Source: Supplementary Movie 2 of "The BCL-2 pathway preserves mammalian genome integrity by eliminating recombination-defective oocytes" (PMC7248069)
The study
The authors work with mice lacking Dmc1, a gene needed to repair the programmed DNA breaks of meiosis, and delete the pro-apoptotic genes Puma and Noxa as well. They study the oocytes of these females, and the embryos made from those oocytes.

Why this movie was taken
It is part of the tests of what eggs from these mothers can do after natural mating with wild-type males. Zygotes were collected from the oviduct at E0.5, freed of cumulus cells and cultured in KSOM medium at 37 °C in an EmbryoScope+ time-lapse incubator. Left panel: embryo from a control mother (in the paper's embryo figure, Dmc1+/- Puma+/- Noxa+/-). Right panel: embryo from a Dmc1-/- Puma-/- Noxa-/- mother. Genotype labels refer to the mother. Images are transmitted light, with no fluorescent marker. The printed clock runs from 0.4 h to 72.2 h over 420 frames, about 10 min apart; the paper's related figure counts hours from zygote collection. No scale bar is shown.

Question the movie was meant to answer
How do embryos from the two kinds of mother develop in culture, and does their development or its timing differ?

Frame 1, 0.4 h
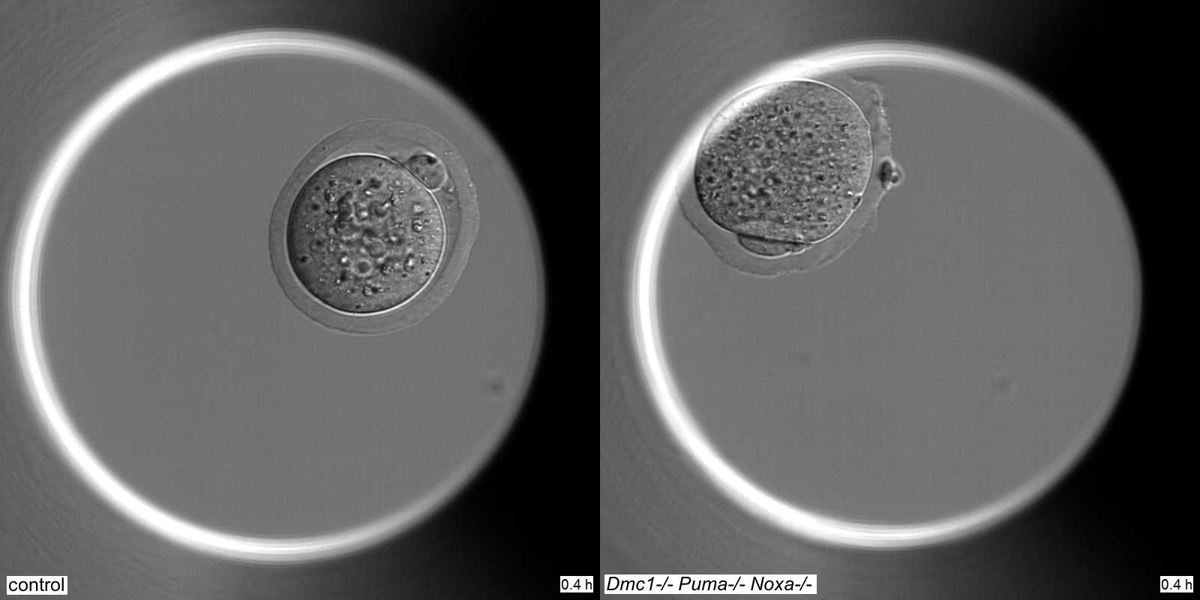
Each panel holds a one-cell egg at about E0.5, still inside its zona pellucida, the glycoprotein shell that keeps the early embryo together. In a normal zygote, maternal and paternal pronuclei replicate their DNA and a first mitosis follows. Maternal mRNA and protein drive this start until the mouse genome takes over, mainly at the two-cell stage. Cleavage, compaction around the eight-cell stage and a fluid-filled blastocyst should then fit roughly within these 72 hours.

The experiment tests the egg's inheritance. DMC1 helps broken meiotic DNA find and copy its homologue. Without it, breaks persist and oocytes normally die; removing PUMA and NOXA blocks that death pathway. Survival does not guarantee sound chromosomes: homologues lacking crossovers would probably missegregate in meiosis, leaving aneuploid eggs. The wild-type father supplies working copies of all three genes, but these cannot correct missing or extra maternal chromosomes.

Neither cell has cleaved. The control egg is round, with a probable polar body in its perivitelline space, evidence of a meiotic division. The mutant-mother egg is larger and fills its thinner, ragged zona more tightly, with a flattened body, probably a polar body, pressed against it. Pronuclei are not clear among the cytoplasmic granules and vesicles, so appearance alone cannot confirm fertilisation, and ploidy is invisible here.

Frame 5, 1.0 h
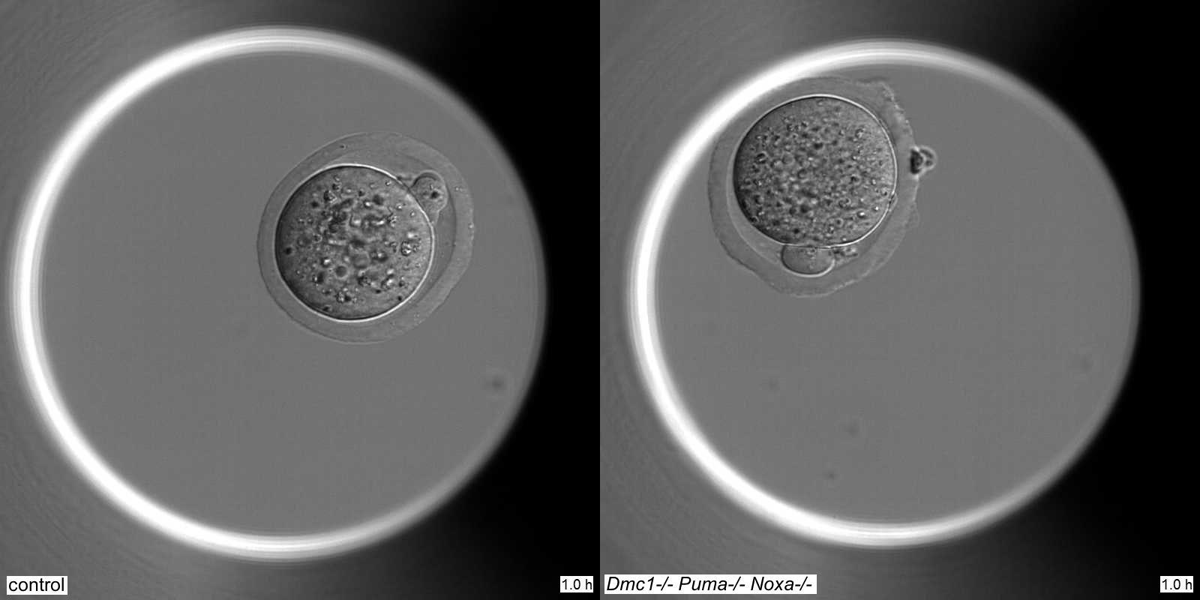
The egg from the mutant mother is probably losing water and returning to a normal volume, while the control egg hardly changes. Over about half an hour, the mutant-mother egg's diameter falls by roughly a tenth. Its surface draws back from the zona and a perivitelline space opens, letting the flattened probable polar body round up. Shrinkage of an osmotically swollen cell fits best: after transfer into KSOM, water could leave as the medium equilibrates or as the egg exports ions and organic osmolytes. Mouse eggs are known to regulate their volume this way. Release from pressure against the well wall may also contribute to the rounding, since the egg moves away from it.

The two eggs are now similar in size, so the earlier large size and tight fit were at least partly transient, and should not be read as a maternal-genotype effect. Neither has cleaved, and pronuclei remain unclear in both.

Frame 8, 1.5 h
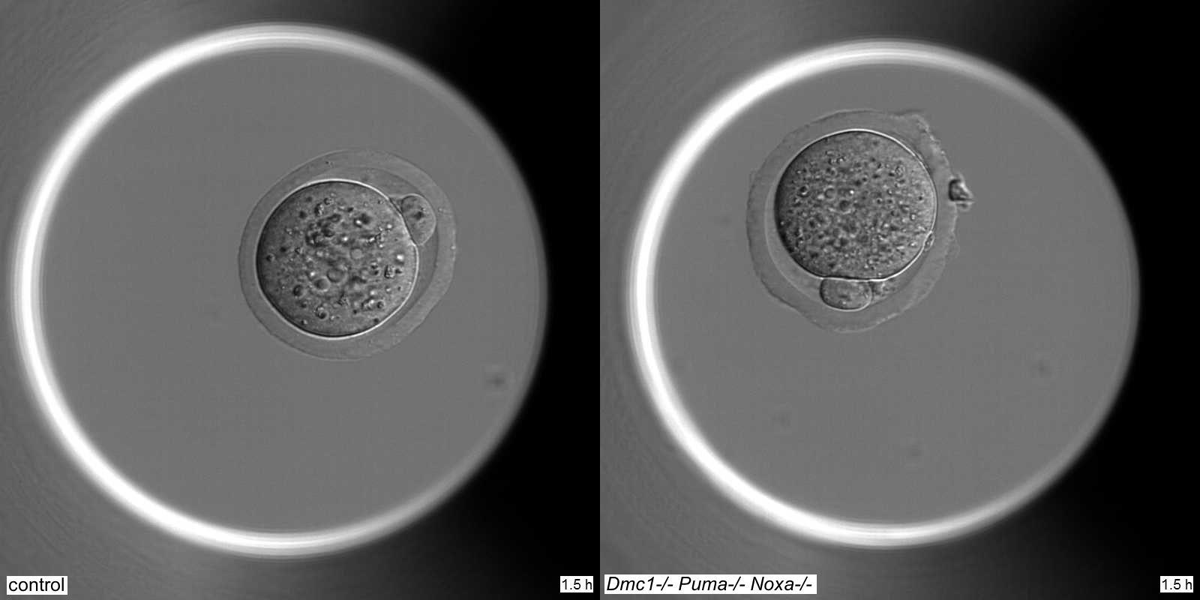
The egg from the mutant mother has probably reached a new volume balance. Its diameter now changes by only 1-2%, compared with roughly a tenth in the previous interval, and the perivitelline space stays open. This quick shrinkage followed by a plateau supports recovery from transient swelling. A dying cell would more likely keep shrinking, bleb or fragment, and its intact, smooth outline shows none of that. The egg and its zona drift away from the well wall together, so this is passive movement, and the volume holds steady as contact is lost.

Both eggs remain single cells, and each keeps its probable polar body. The control zygote holds two smooth, round bodies side by side near its centre, each about a tenth of its width. Their size, number and place would suit nucleolus precursor bodies: in mouse zygotes several small ones fuse into a single large one in each pronucleus (PMC6101414). No pronuclear envelope is resolved, however, and large vesicles remain possible. The mutant-mother egg contains similar round bodies among many vesicles, but none can be singled out. Neither egg has a furrow. A normal zygote could be replicating DNA or nearing mitosis at this stage, so there is still no developmental difference to attribute to maternal genotype.

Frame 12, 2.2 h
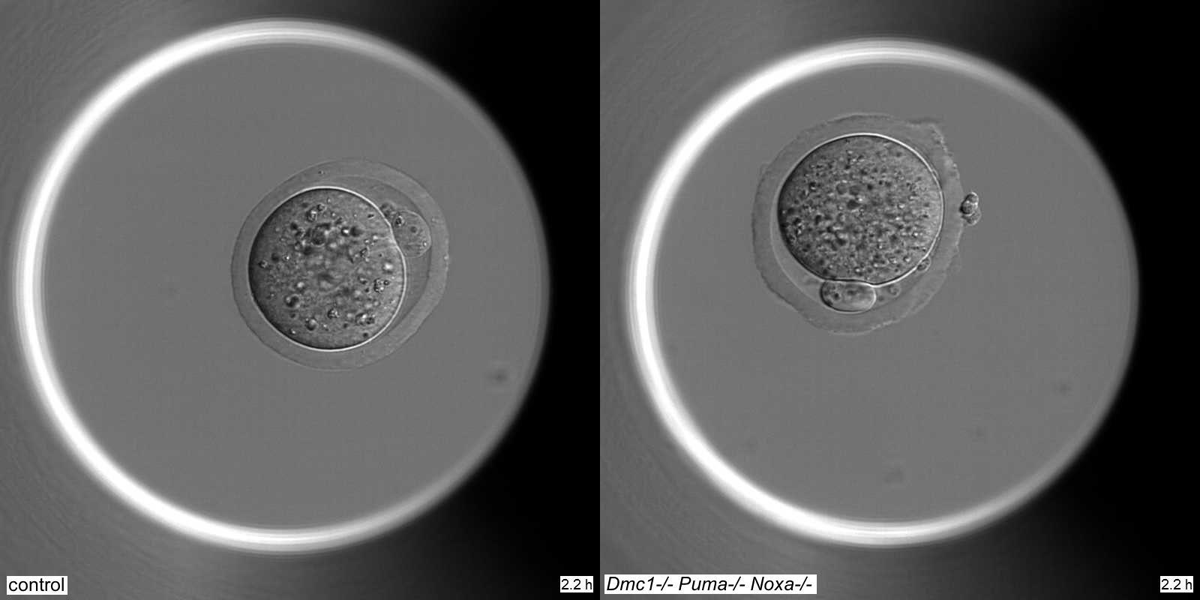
The control zygote is probably entering its first mitosis, with its pronuclei breaking down. By about 2.2 h the two smooth round bodies near its centre fade, and the centre loses its coarse vesicles and turns hazy, its texture contrast falling by about a fifth. The vesicles nearer the cortex stay just as sharp, so a change of focus alone does not explain it. Nuclear envelope breakdown dissolves the nucleolus precursor bodies, and an assembling spindle then keeps vesicles out of its territory, which fits both changes. Neither an envelope nor a spindle is resolved, so this remains an inference. The cell outline stays round, apart from the dent where the probable polar body presses in, and the polar body's changing profile suggests the egg also rolls slightly.

The mutant-mother egg holds a steady volume, which extends the plateau and further supports recovery from swelling rather than progressive damage. Its probable polar body keeps its place, with small bodies beside it that may be fragments of a polar body. Its centre stays full of vesicles, which fits interphase but cannot distinguish DNA replication from arrest. If the reading of the control is right, the two eggs now differ in cell-cycle phase, which different fertilisation times could explain.

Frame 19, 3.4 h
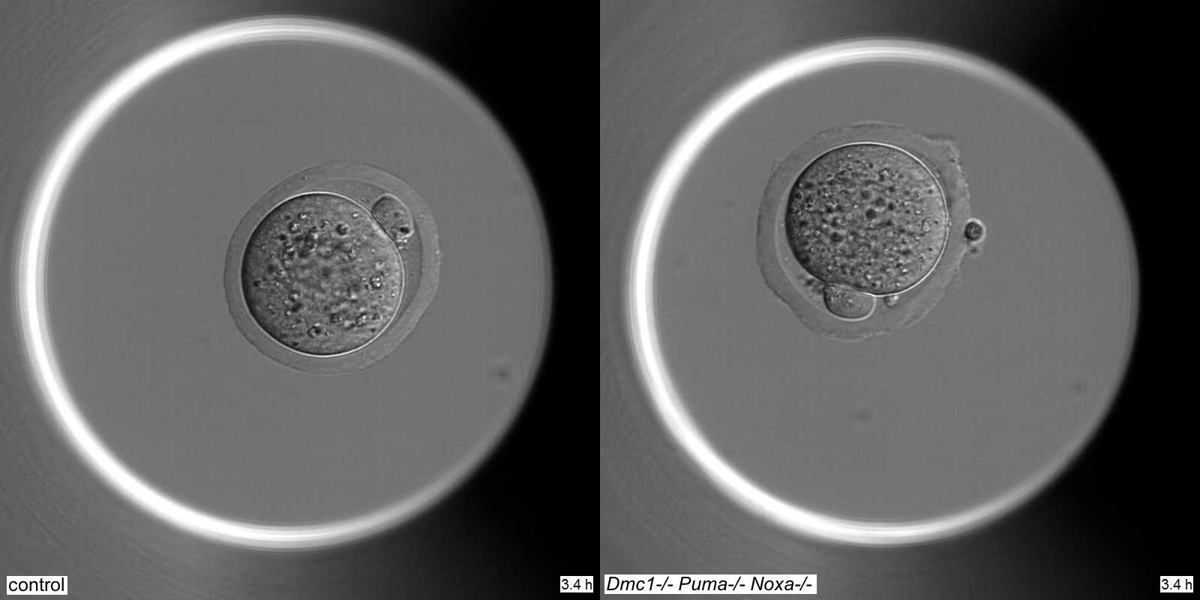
The control zygote is probably in its first mitosis. Its hazy, vesicle-poor centre persists for the whole 1.2 h, while the vesicles around it stay sharp, as expected if a spindle occupies the middle of the cell and excludes organelles. The first mouse mitosis is unusually long, with median times from nuclear envelope breakdown to anaphase of about 1.6-1.9 h in live zygotes, because its anaphase-promoting complex is activated late (PMC5575289). A cell that began at about 2.2 h could therefore still be aligning its chromosomes. No furrow has appeared. Its probable polar body shifts around the egg's edge and changes profile, so the egg may also be rolling a little.

The mutant-mother egg remains one cell with a steady volume. Nearly two hours at this size make continuing osmotic damage unlikely. Its centre stays evenly filled with vesicles, without the clearing seen in the control, so it is probably still in interphase; no pronucleus is resolved.

Outside the mutant-mother egg's zona, a small cell or cell cluster, probably leftover cumulus, repeatedly changes shape and position, then looks rounder. It could be blebbing or tumbling, and says nothing about the egg's viability.

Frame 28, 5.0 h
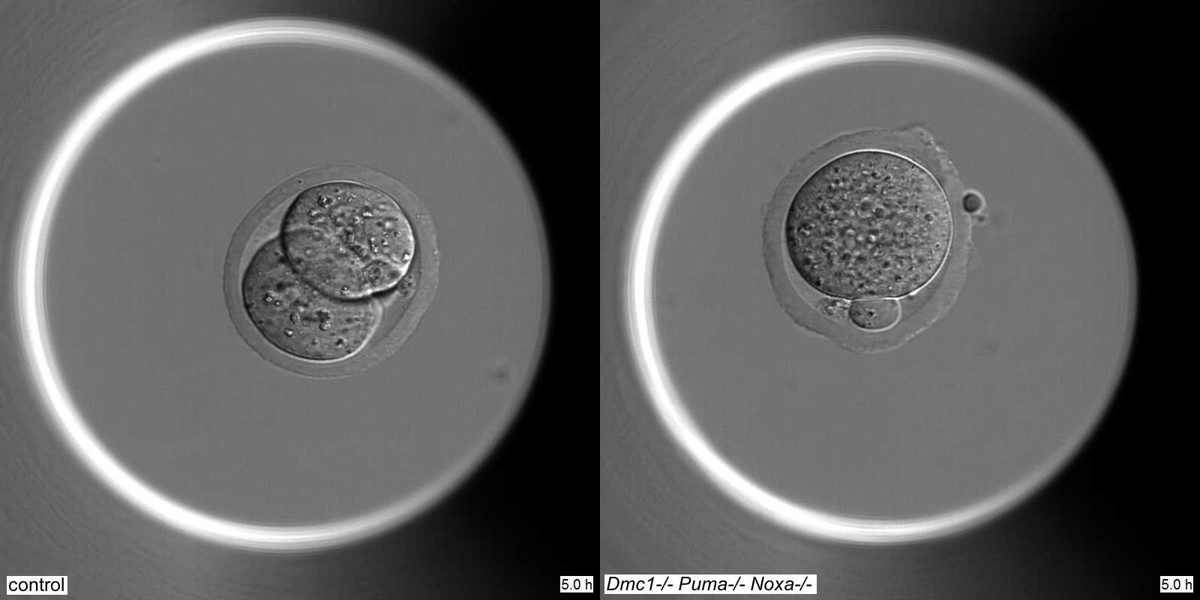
The control zygote has completed its first mitotic cleavage, becoming two blastomeres between 3.6 and 3.8 h. An actomyosin ring probably pinched the cell apart, but the furrow itself falls between consecutive views, so cytokinesis takes little more than ten minutes. It comes about 1.5 h after the centre cleared, close to the known length of the first mouse mitosis, which strengthens the reading of that clearing as nuclear envelope breakdown and spindle assembly. Each daughter is roughly four-fifths the zygote's diameter, about what an equal halving of volume without growth predicts. The daughters overlap because one lies partly above the other; over the next hour they round up and shift within the zona, as the cortex probably relaxes after cytokinesis. The division strongly supports fertilisation, though parthenogenetic cleavage is possible.

The mutant-mother egg remains one intact cell without a furrow. Its vesicles look coarser, which may be reorganisation or just a different focal plane, and they still fill its centre, so it has probably not entered mitosis. It now trails the control, but fertilisation times can differ by hours, so one pair cannot show a maternal-genotype delay.

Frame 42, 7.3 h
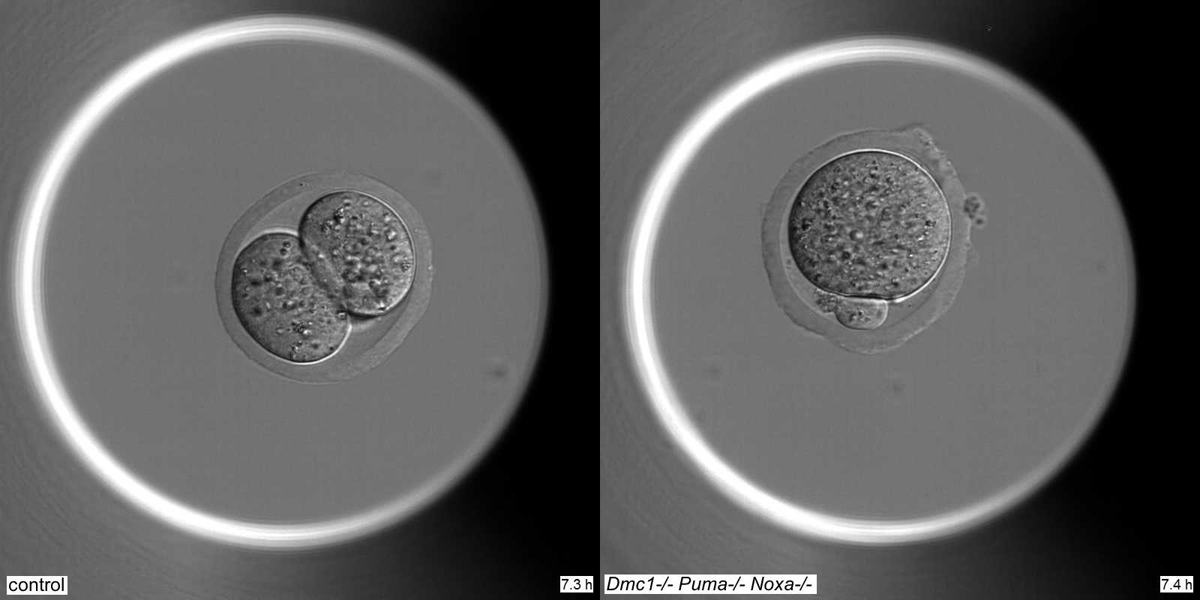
The control embryo is settling into its second interphase. Its two blastomeres begin partly stacked, then slide into a side-by-side arrangement, mostly by about 6 h, and meet along a broader, straighter interface. Cortical relaxation after cytokinesis and cadherin adhesion could favour this, but tilting of the pair within the zona probably explains much of the lost overlap. Neither blastomere divides again, as expected: the mouse two-cell stage usually lasts most of a day, covering DNA replication and the main activation of the embryonic genome, both invisible here.

The mutant-mother egg remains one intact cell of nearly constant size, without a furrow. Its coarse vesicles give way to a finer, more mixed texture, through cytoplasmic reorganisation or a changed focal plane. Its probable polar body flattens and rounds reversibly without clear breakdown. The egg now trails the control's cleavage by at least 3.5 h, still compatible with later fertilisation, slow interphase or failed fertilisation.

The small cell outside its zona breaks into a cluster by 5.8 h, perhaps a dying cumulus cell.

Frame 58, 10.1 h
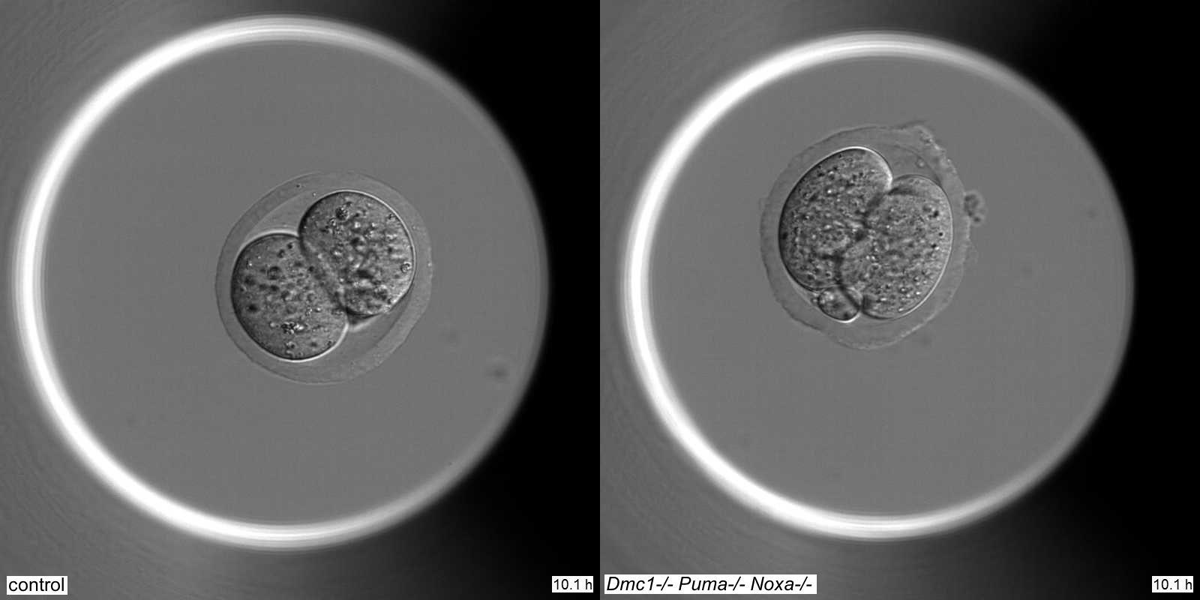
The embryo from the mutant mother has now completed its first mitotic cleavage, splitting into two roughly equal blastomeres between 9.9 and 10.1 h. It stays undivided until then, so cytokinesis is fast after a long wait, and the furrow itself is not caught. From about 7.9 h its centre loses vesicles and turns finer-grained and faintly streaked across the future division plane, while the vesicles nearer the cortex stay as sharp as before. This is the same central clearing that preceded the control's division, so the pronuclei have probably broken down and a spindle formed. The lead-up lasts about two hours, against about 1.5 h in the control, so most of the lag between the embryos was already there when this one entered mitosis. The daughters are still elongated and meet along an uneven border, as expected before the cortex relaxes. The probable polar body sits at one end of the cleft, where the new plane emerges.

Division makes failed fertilisation or permanent one-cell arrest much less likely, though parthenogenesis remains possible. The embryo cleaves about six hours after the control, through later fertilisation or a longer first interphase. Equal daughters show that cytokinesis works, not that chromosomes segregated correctly.

The control remains at two cells, consistent with its long second interphase.

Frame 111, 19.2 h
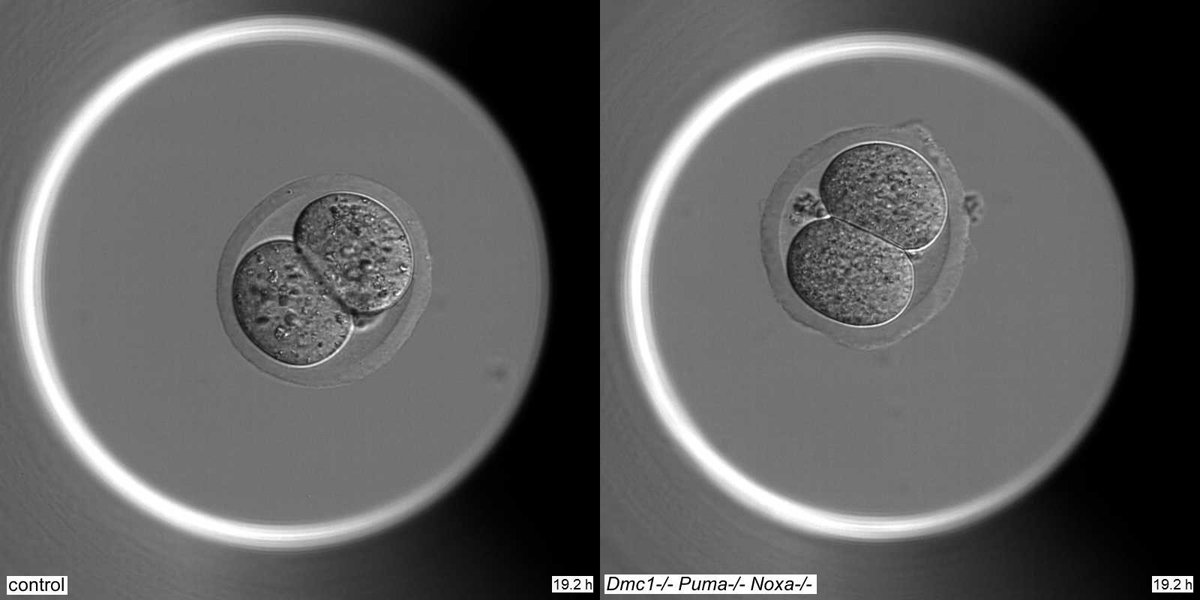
The embryo from the mutant mother has finished recovering from its first cleavage and is now in a long two-cell interphase. Its blastomeres are still misshapen and meet along a ragged border at 11.6 h, but are smooth and rounded by 13.2 h, probably as cortical actomyosin tension becomes even again. Their contact then straightens and stays stable, probably held by cadherin adhesion. The pair also turns inside its stationary zona, carrying the probable polar body along with the cleft.

That body is round and smooth at 13.2 h but a granular cluster by 14.7 h, so it breaks down quickly. Polar bodies normally degenerate, often by apoptosis. If it is one, it carries only maternal, Puma- and Noxa-null DNA, so its loss would not need those genes. Both blastomeres stay intact.

The control remains at two cells, about 15 h after cleaving, within the normal range. Neither embryo has entered a second division, so the first-cleavage gap cannot yet be compared with second-cycle length.

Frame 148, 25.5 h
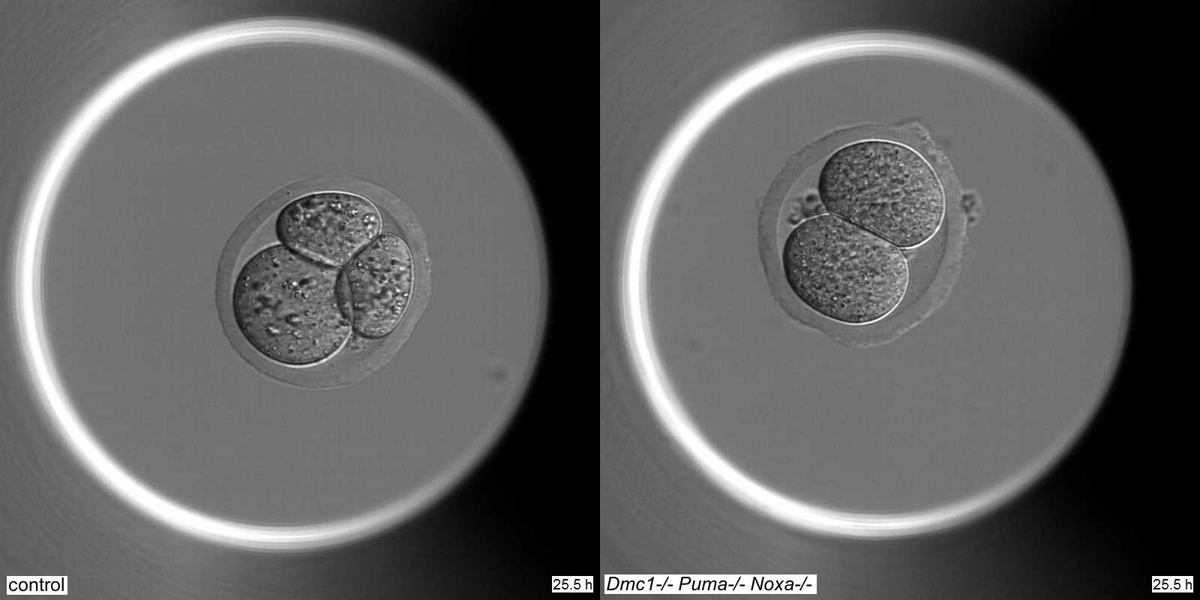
The control embryo has begun its second round of cleavage: one blastomere divides while its sister stays whole, giving three cells. A shallow furrow indents its free side at 24.8 h and the daughters are separate by 25.0 h, so cytokinesis again takes little more than ten minutes after a long interphase. The two daughters look similar in size and are pressed into ovals against each other and the undivided sister, consistent with volume being halved without growth. Sister blastomeres commonly divide out of step in mouse embryos, so a three-cell stage is normal. The dividing cell's cycle lasted about 21 h, and entering this mitosis fits successful embryonic genome activation, since mouse embryos blocked in transcription usually arrest at two cells.

The embryo from the mutant mother remains at two smooth, intact blastomeres, only about 15.5 h after its own cleavage. It is therefore not overdue: a control-length cycle would bring division near 31-32 h, so its present lag needs only the late first cleavage. Remnants of its probable polar body persist beside the cleft as loose, rounded fragments.

